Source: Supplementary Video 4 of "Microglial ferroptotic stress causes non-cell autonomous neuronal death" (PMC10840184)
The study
The authors use primary mouse cultures of microglia, astrocytes and neurones, human ALS spinal cord and ALS model mice to ask how ferroptosis, an iron-dependent form of cell death involving lipid peroxidation, relates to neuronal death.

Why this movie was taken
To follow lipid peroxidation live in isolated primary mouse microglia given RSL3, an inhibitor of the enzyme GPX4, alone or with a test compound. Five columns: control; RSL3; RSL3 + Lip1 (liproxstatin-1, a lipid radical scavenger); RSL3 + CuII(atsm), a copper compound; RSL3 + DFN (deferiprone, an iron chelator). Rows: microglia labelled with fluorescent isolectin (magenta); lipid peroxidation reported by the dye C11-BODIPY (yellow; the paper's measure is oxidised relative to reduced dye); merge. Dyes were added 15 min before treatments. The printed clock runs from 00:20 to 05:00 over 15 frames, probably hours:minutes, so 20 min apart. The RSL3 dose and scale bar length for this movie are not stated in the text available.

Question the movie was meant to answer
Does the lipid peroxidation signal in microglia change over time, and does it differ between the five conditions?

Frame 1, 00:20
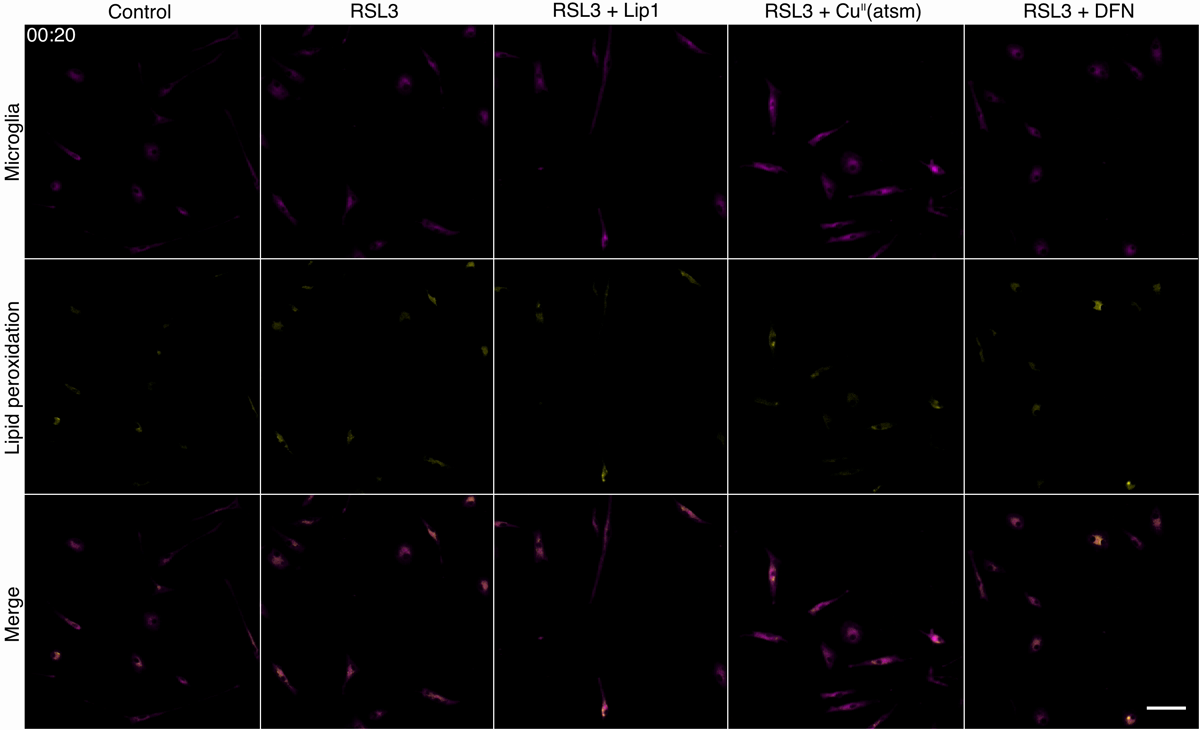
These isolated mouse microglia, labelled by isolectin binding to their surface sugars, are alive in shape and only lightly peroxidised at 20 min, with a mix of spindle cells with long processes and flatter, rounded cells across the conditions. Microglial membranes are rich in polyunsaturated phospholipids, which iron can help oxidise in a radical chain reaction. GPX4 normally uses glutathione to reduce the resulting lipid hydroperoxides to harmless alcohols. RSL3 blocks that step, so hydroperoxides should build up and, with iron, seed more radicals. The rescue arms test different links: liproxstatin-1 traps the radicals, deferiprone withdraws iron, and CuII(atsm), reported elsewhere to inhibit ferroptosis (PMC10928073), may act as a radical trap too.

C11-BODIPY reports faint oxidation in small patches of the cell bodies, mostly beside the nucleus, where internal membranes are dense. In the study's mixed-glia movie the row of this name differs from the oxidised-dye row and looks like a background-masked ratio to the reduced dye, so the signal here is probably corrected for dye amount, though that is not stated. The RSL3 field totals about two and a half times the control field, but the three rescue fields also exceed control, and a few liproxstatin-1 and deferiprone cells are among the brightest. That scatter more likely reflects basal oxidation or incomplete dye loading than GPX4 loss. No clear treatment effect is established yet, and this frame serves as the near-baseline.

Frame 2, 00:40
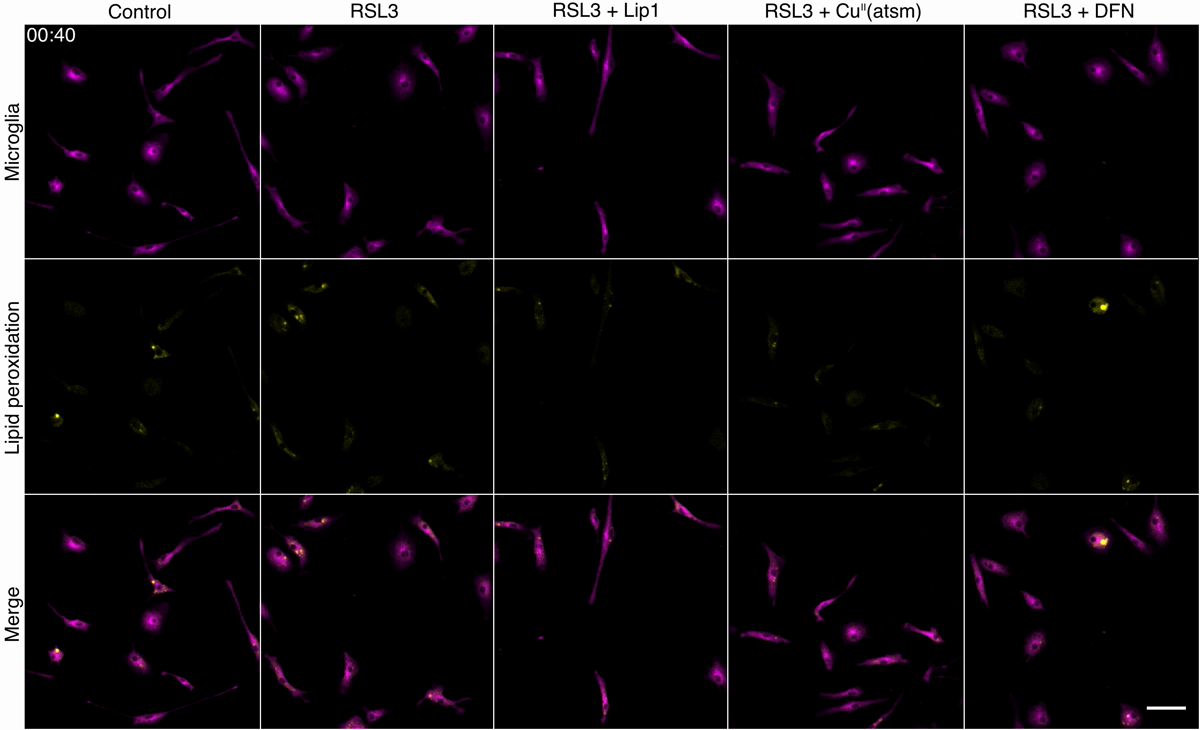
The microglia have not yet entered runaway peroxidation 20 minutes later: RSL3 cells stay spread and attached, and the C11-BODIPY signal now reports from more of each cell body in every arm, most steeply in the controls. A rise shared with untreated cells points to continuing dye loading or sharper focus rather than to GPX4 loss. The faint perinuclear haze has given way in several RSL3 cells to bright spots beside the nucleus. Control cells form similar spots, and the brightest cell of all is in the deferiprone arm, so these spots do not depend on GPX4 loss either. They are probably lipid droplets or lysosomes, where the lipophilic dye or oxidised lipid can collect. Liproxstatin-1 and CuII(atsm) cells also hold spots, on average fainter.

Isolectin brightens about two- to fivefold in every arm, outlining whole cells, processes and dark nuclei, which suggests continued lectin binding and uptake and again perhaps better focus. The RSL3 excess over control seen at 00:20 has narrowed, so it still cannot be called a drug effect.

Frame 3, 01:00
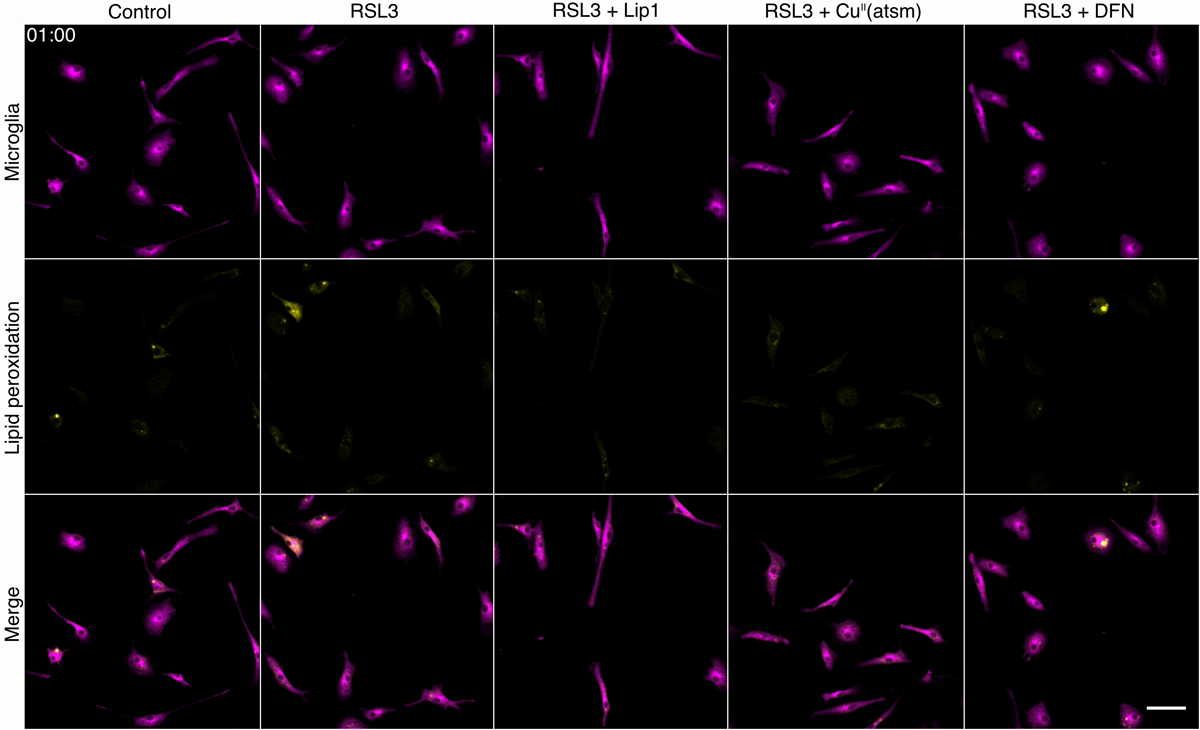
One RSL3-treated microglial cell has probably begun runaway peroxidation. Its C11-BODIPY signal, confined to a few perinuclear spots 20 minutes ago, has more than doubled, now fills the cytoplasm and extends into a pointed process, leaving only the nucleus dark. Such a spread fits a radical chain moving through the cell's internal membranes once GPX4 can no longer clear hydroperoxides, though a surge in dye uptake could contribute if the signal is not fully corrected for dye amount. The cell is still attached, but isolectin shows that over the same interval it has withdrawn the fine branches at both ends, keeping one thicker process. That could be ordinary motility or an early response, so oxidation cannot be placed before the first shape change, only before any visible breakdown.

The flat cell beside it stays dim, and most other RSL3 cells change little, so cells probably differ in iron, lipid or antioxidant reserve and cross the threshold separately. No control, liproxstatin-1 or CuII(atsm) cell shows this change, and the bright deferiprone cell keeps its old, localised signal. One cell is suggestive, but not yet a treatment effect.

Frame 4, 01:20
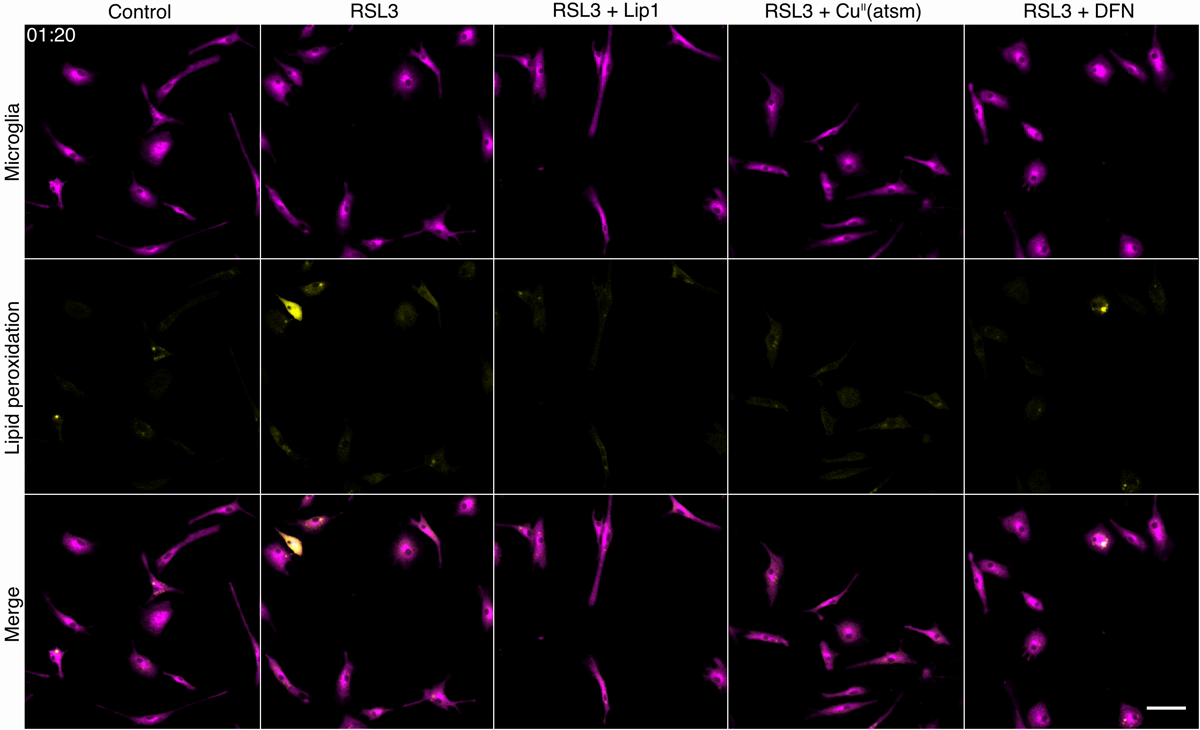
The RSL3-treated microglial cell that looked to be entering runaway peroxidation has now gone much further. Within 20 minutes its C11-BODIPY signal has roughly doubled again and fills the cytoplasm almost evenly, swamping its earlier spots and sparing only the nucleus. This acceleration supports a self-feeding chain, in which unreduced hydroperoxides react with iron to make radicals that attack neighbouring lipids. The cell body has become smoother and more compact, perhaps an early loss of tension or adhesion, but it keeps its pointed process and isolectin label, so it has not visibly ruptured.

The first shared rise may also be starting. A flat RSL3 cell, now rounder in outline, more than doubles its faint, diffuse signal, and the upper cell, a spindle cell, the edge cell and a small cell also gain half or more. Control and rescue fields rise by only about an eighth to a quarter, so the separation is still small. The flat cell touching the bright one stays dim, so oxidation is not yet spreading by contact, and the bright deferiprone cell stays localised. Full runaway is seen only under RSL3 alone, and still in one cell.

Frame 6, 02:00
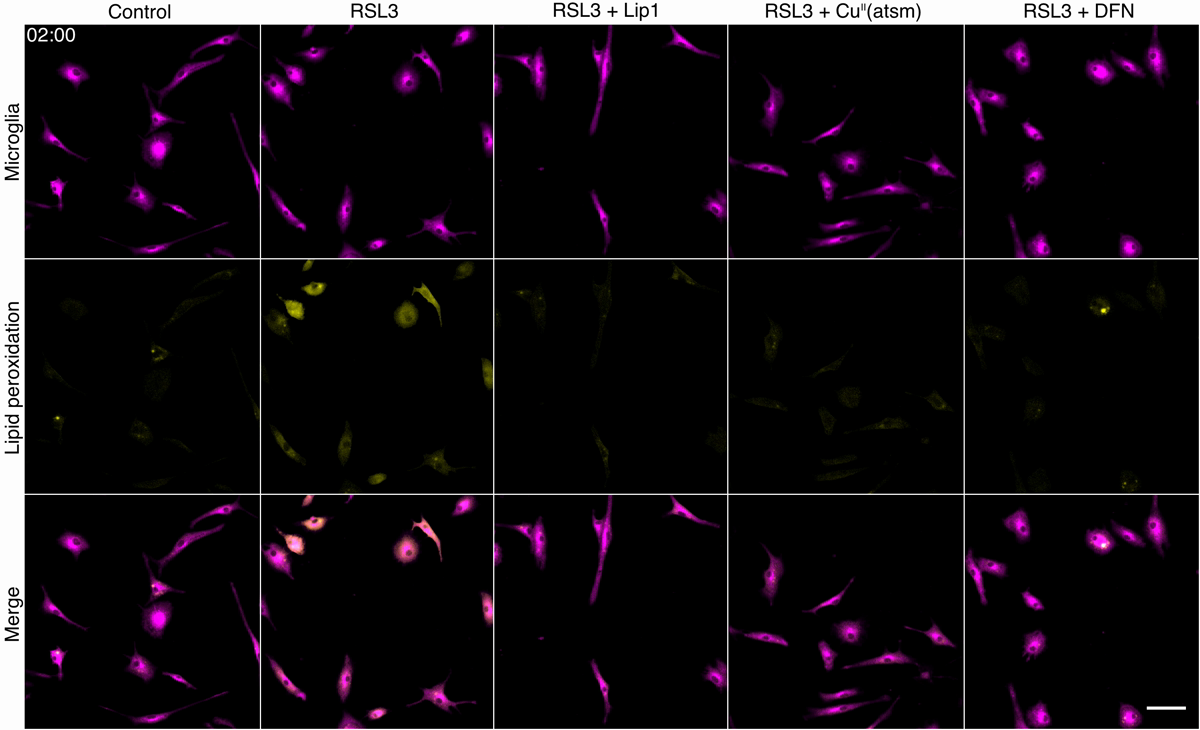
GPX4 loss is now overwhelming the RSL3 microglia as a population. Over these 40 minutes C11-BODIPY signal rises through the cytoplasm of nearly every cell in that arm, including the flat cell whose faint rise at 01:20 now proves real, and the mean over labelled cells reaches about five times control. Only cells cut by the lower and left borders stay clearly low. Widely separated cells climb together, and the flat neighbour touching the first bright cell gains less than some distant ones. This favours each cell exhausting its own antioxidant reserve over spread by contact, with the first cell an early outlier.

That cell climbs further to a peak at 01:40, then loses over two fifths of its mean signal by 02:00 as its outline turns ragged, its cytoplasm mottled and its body slightly broader. Its membranes have probably begun to fail, letting oxidised dye escape or fresh reduced dye enter, though bleaching or a focus change could contribute; its isolectin label persists, and no death marker is shown.

Control, liproxstatin-1, CuII(atsm) and deferiprone cells change little, so radical trapping or iron withdrawal appears to hold the chain reaction in check.

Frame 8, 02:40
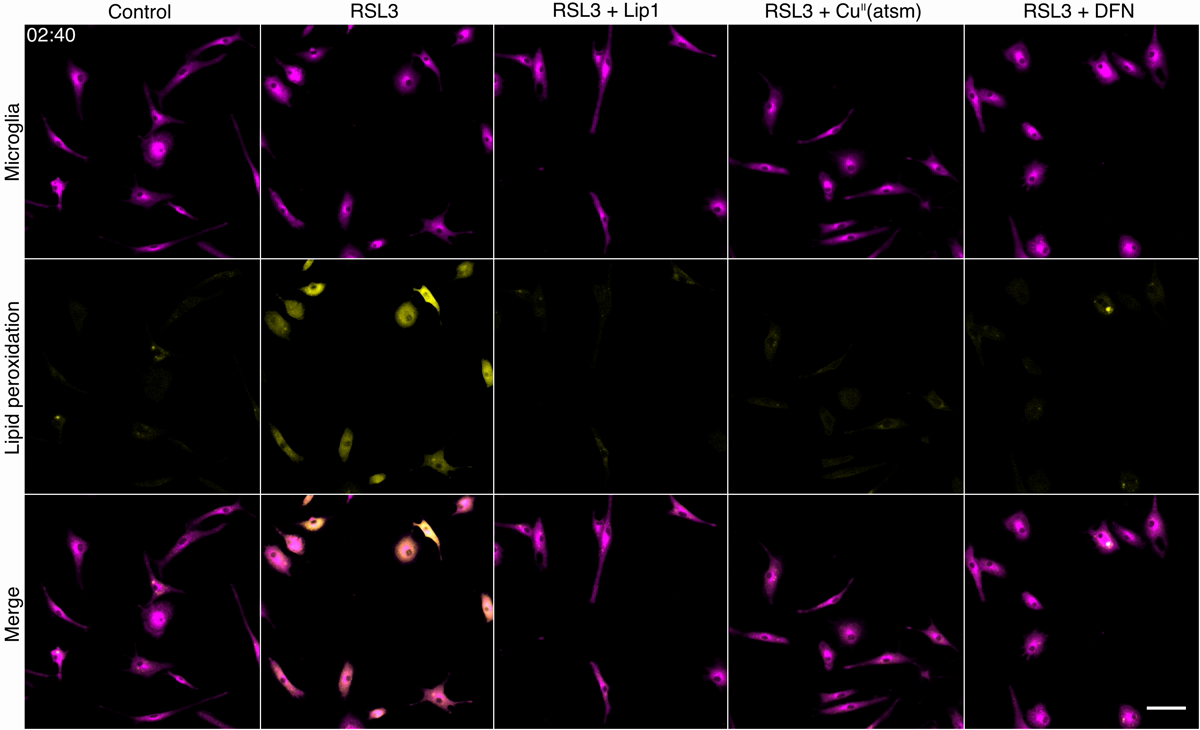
The RSL3 microglia are moving deeper into peroxidation, each at its own pace. Over 40 minutes C11-BODIPY signal rises most in absolute terms in a spindle cell, whose long process shortens as its body fills with signal, and in a cell at the field edge; both roughly double. The flat neighbour of the first cell, the corner, star-shaped and lower spindle cells also double or more from dimmer starts, so the chain reaction is accelerating in most of the arm, not just in its brightest members. Their label becomes smoother, as expected if oxidation now involves membranes throughout the cytoplasm. Several cells become more compact, perhaps because oxidised membranes and failing adhesion no longer support protrusions, although the star-shaped cell keeps its arms. One control cell instead elongates, showing normal motility.

The first cell to peroxidise fades further while its neighbours brighten under the same illumination. This makes uniform bleaching a poor explanation and fits dye exchange or further breakdown, but it keeps its body and isolectin label, so rupture remains unproven.

Liproxstatin-1, CuII(atsm) and deferiprone cells stay near control levels, apart from the deferiprone cell's long-standing bright spot, so protection is holding.

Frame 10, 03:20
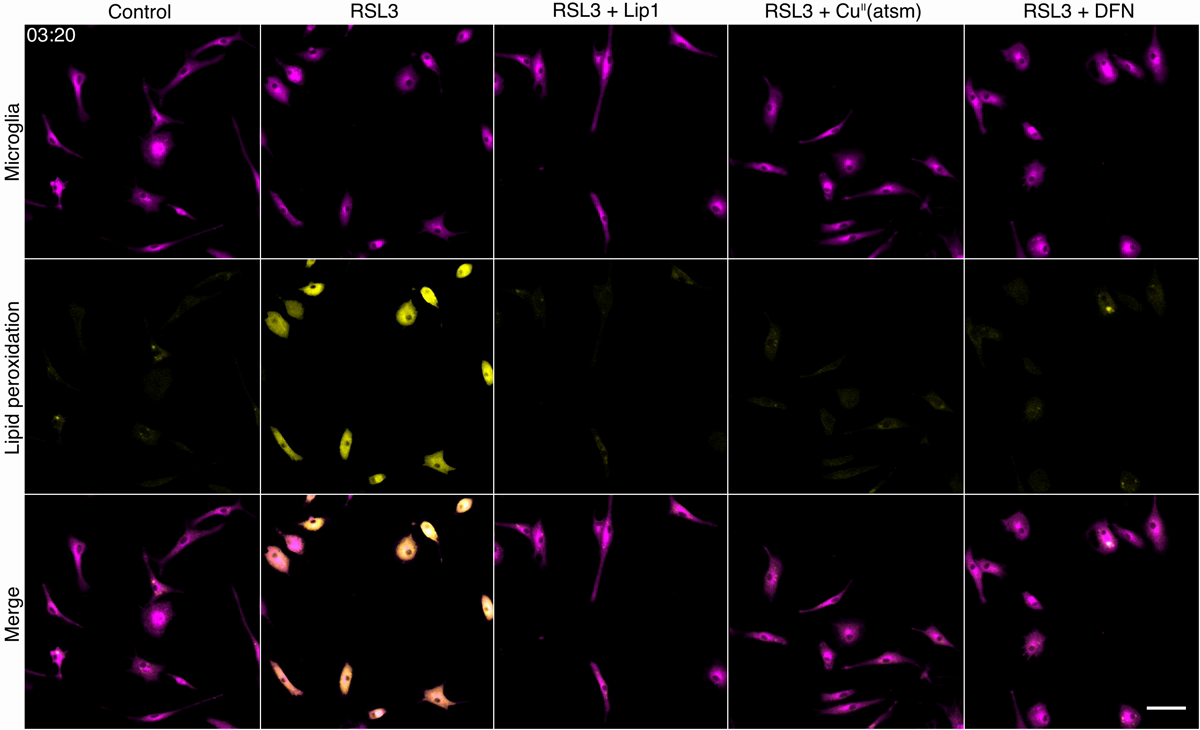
The RSL3 microglia are now starting to lose their shape as peroxidation nears its peak in many cells. C11-BODIPY signal climbs steadily in most cells over these 40 minutes, and the corner cell and the first cell's flat neighbour both more than double. The steep-rising spindle cell keeps its process at 03:00, then within 20 minutes collapses into a smooth oval, leaving small labelled remnants and a thin isolectin thread where its processes lay. The star-shaped cell draws in most of its arms, having held them until now. Because intense oxidation comes first and collapse follows, membrane damage is probably undermining adhesion and cytoskeletal support. In ferroptotic mouse macrophages calcium entry and rounding follow lipid peroxidation (PMC10987646), but calcium is not measured here. Most nuclei remain dark and bodies intact, so death is not shown.

The first cell to peroxidise stays low among the cells that ignited, and a cell at the upper border now fades from its own peak, so the fall is no longer unique to one cell. The cells cut by the lower and left borders have not ignited.

Control, liproxstatin-1, CuII(atsm) and deferiprone cells keep their processes and low signal, which so far ties the collapse to unchecked lipid oxidation rather than to imaging.

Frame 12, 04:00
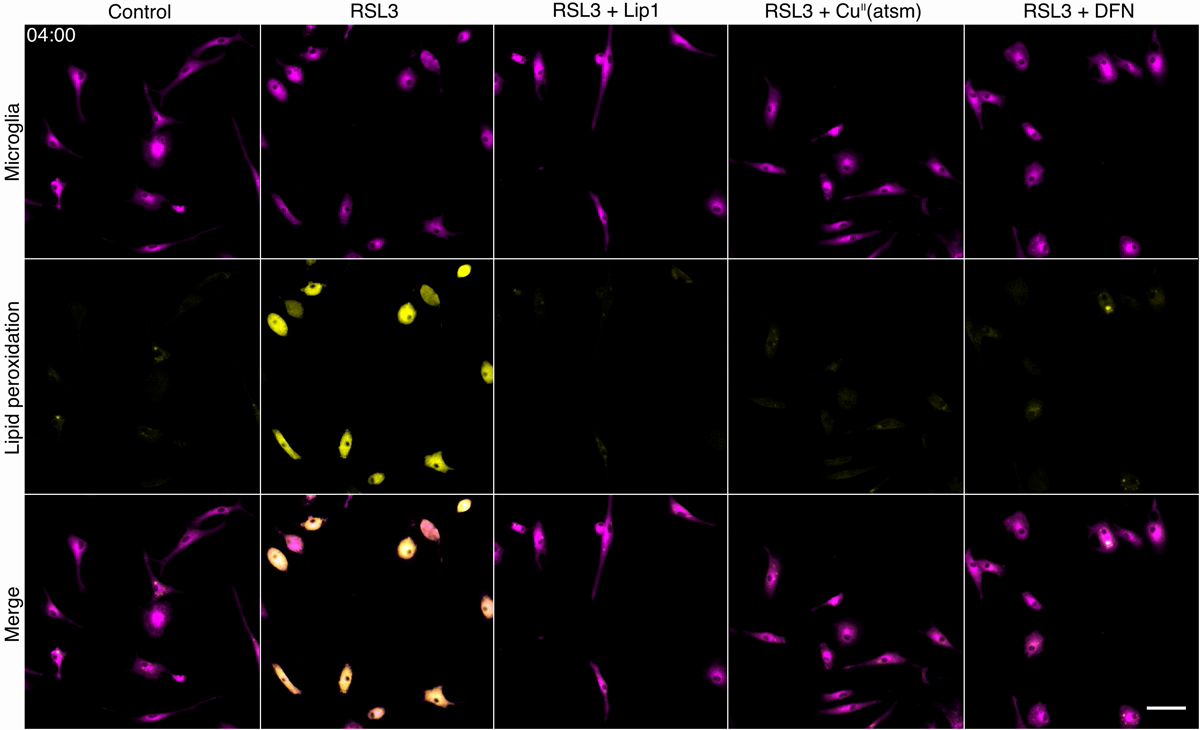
The RSL3 microglia are now passing one by one from peak oxidation into probable membrane failure. The collapsed spindle cell loses much of its C11-BODIPY signal by 03:40 and more by 04:00, while its body broadens and turns mottled, and the upper-border cell fades almost completely. This repeats the first cell's rise and fall, in the spindle's case with visible collapse between. Water entry through damaged membranes with dye loss or exchange could explain it, although flattening could contribute. The edge cell dims too. Others plateau or still brighten: the first cell's flat neighbour climbs steadily and draws into a smooth oval, near the ceiling by 04:00, more than two hours after the cell it touches. No cell visibly bursts.

By 03:40 a control spindle cell, two liproxstatin-1 cells and a CuII(atsm) spindle cell collapse abruptly into compact, isolectin-bright bodies without an oxidation surge. Untreated cells do this too, so it probably reflects background death or a shared stress, and collapse alone is not specific to peroxidation. Intense oxidation followed by swelling and fading sets RSL3 alone apart. In the deferiprone arm most cells stay low, but one cell gains a modest perinuclear glow, perhaps incomplete protection.

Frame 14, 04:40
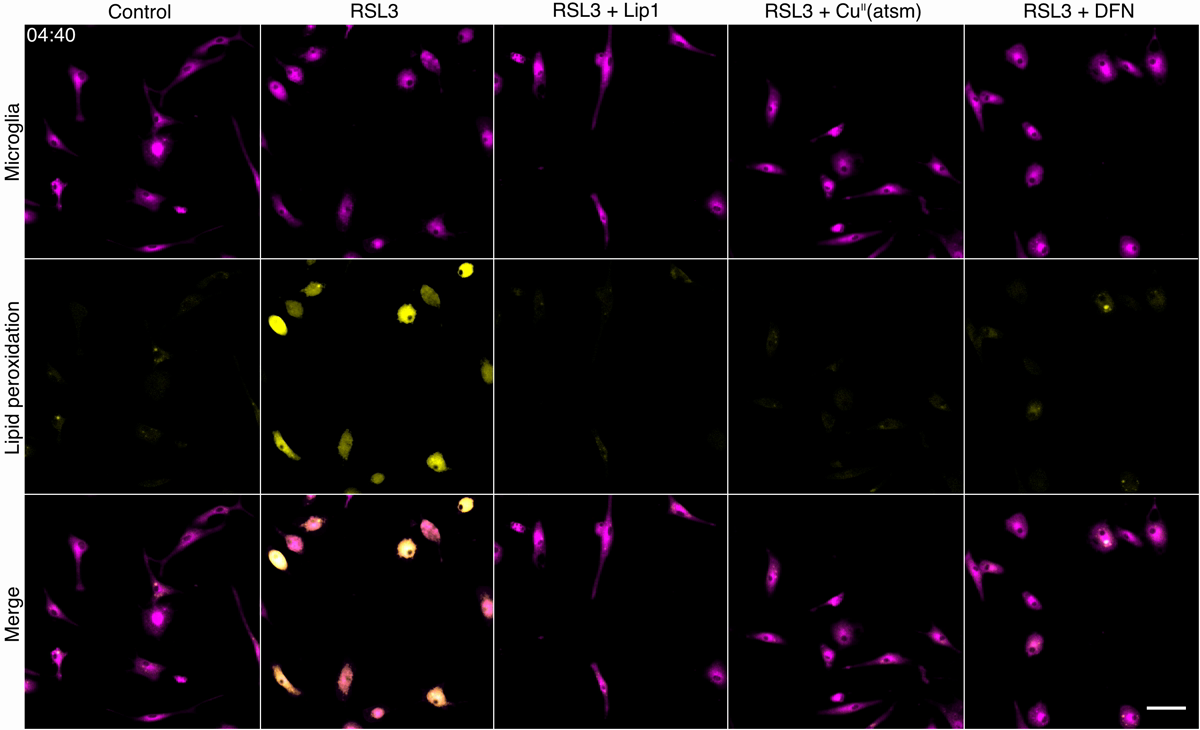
Membrane failure now becomes visible in the RSL3 microglia: cells that lose their C11-BODIPY signal blow out faint, isolectin-labelled balloons beyond their former outline. The edge cell has one by 04:20, and the lower spindle cell, whose signal falls by more than half from 04:00, broadens and grows pale caps. The upper cell near the first responder and a small cell at the lower border both lose signal and balloon between 04:20 and 04:40. Such balloons are typical of ferroptotic mouse macrophages and precede rupture (PMC10987646). They fit water entering a damaged cell and lifting its plasma membrane away from the oxidised body. The dark nucleus becomes indistinct as signal falls in the lower spindle and small cells, perhaps because internal membranes leak.

The later cells are still near peak: the flat neighbour stays an intense, smooth oval, another bright cell develops a scalloped edge, and the corner cell rounds up with a dark pocket, probably the nucleus, at its margin. The elongated cell starts to fade, and the star-shaped cell pulls in further.

No such balloon appears in the other arms. A second CuII(atsm) cell shrinks to a compact body by 04:20 without an oxidation rise. Two deferiprone cells show a modest perinuclear rise, far below RSL3 cells.

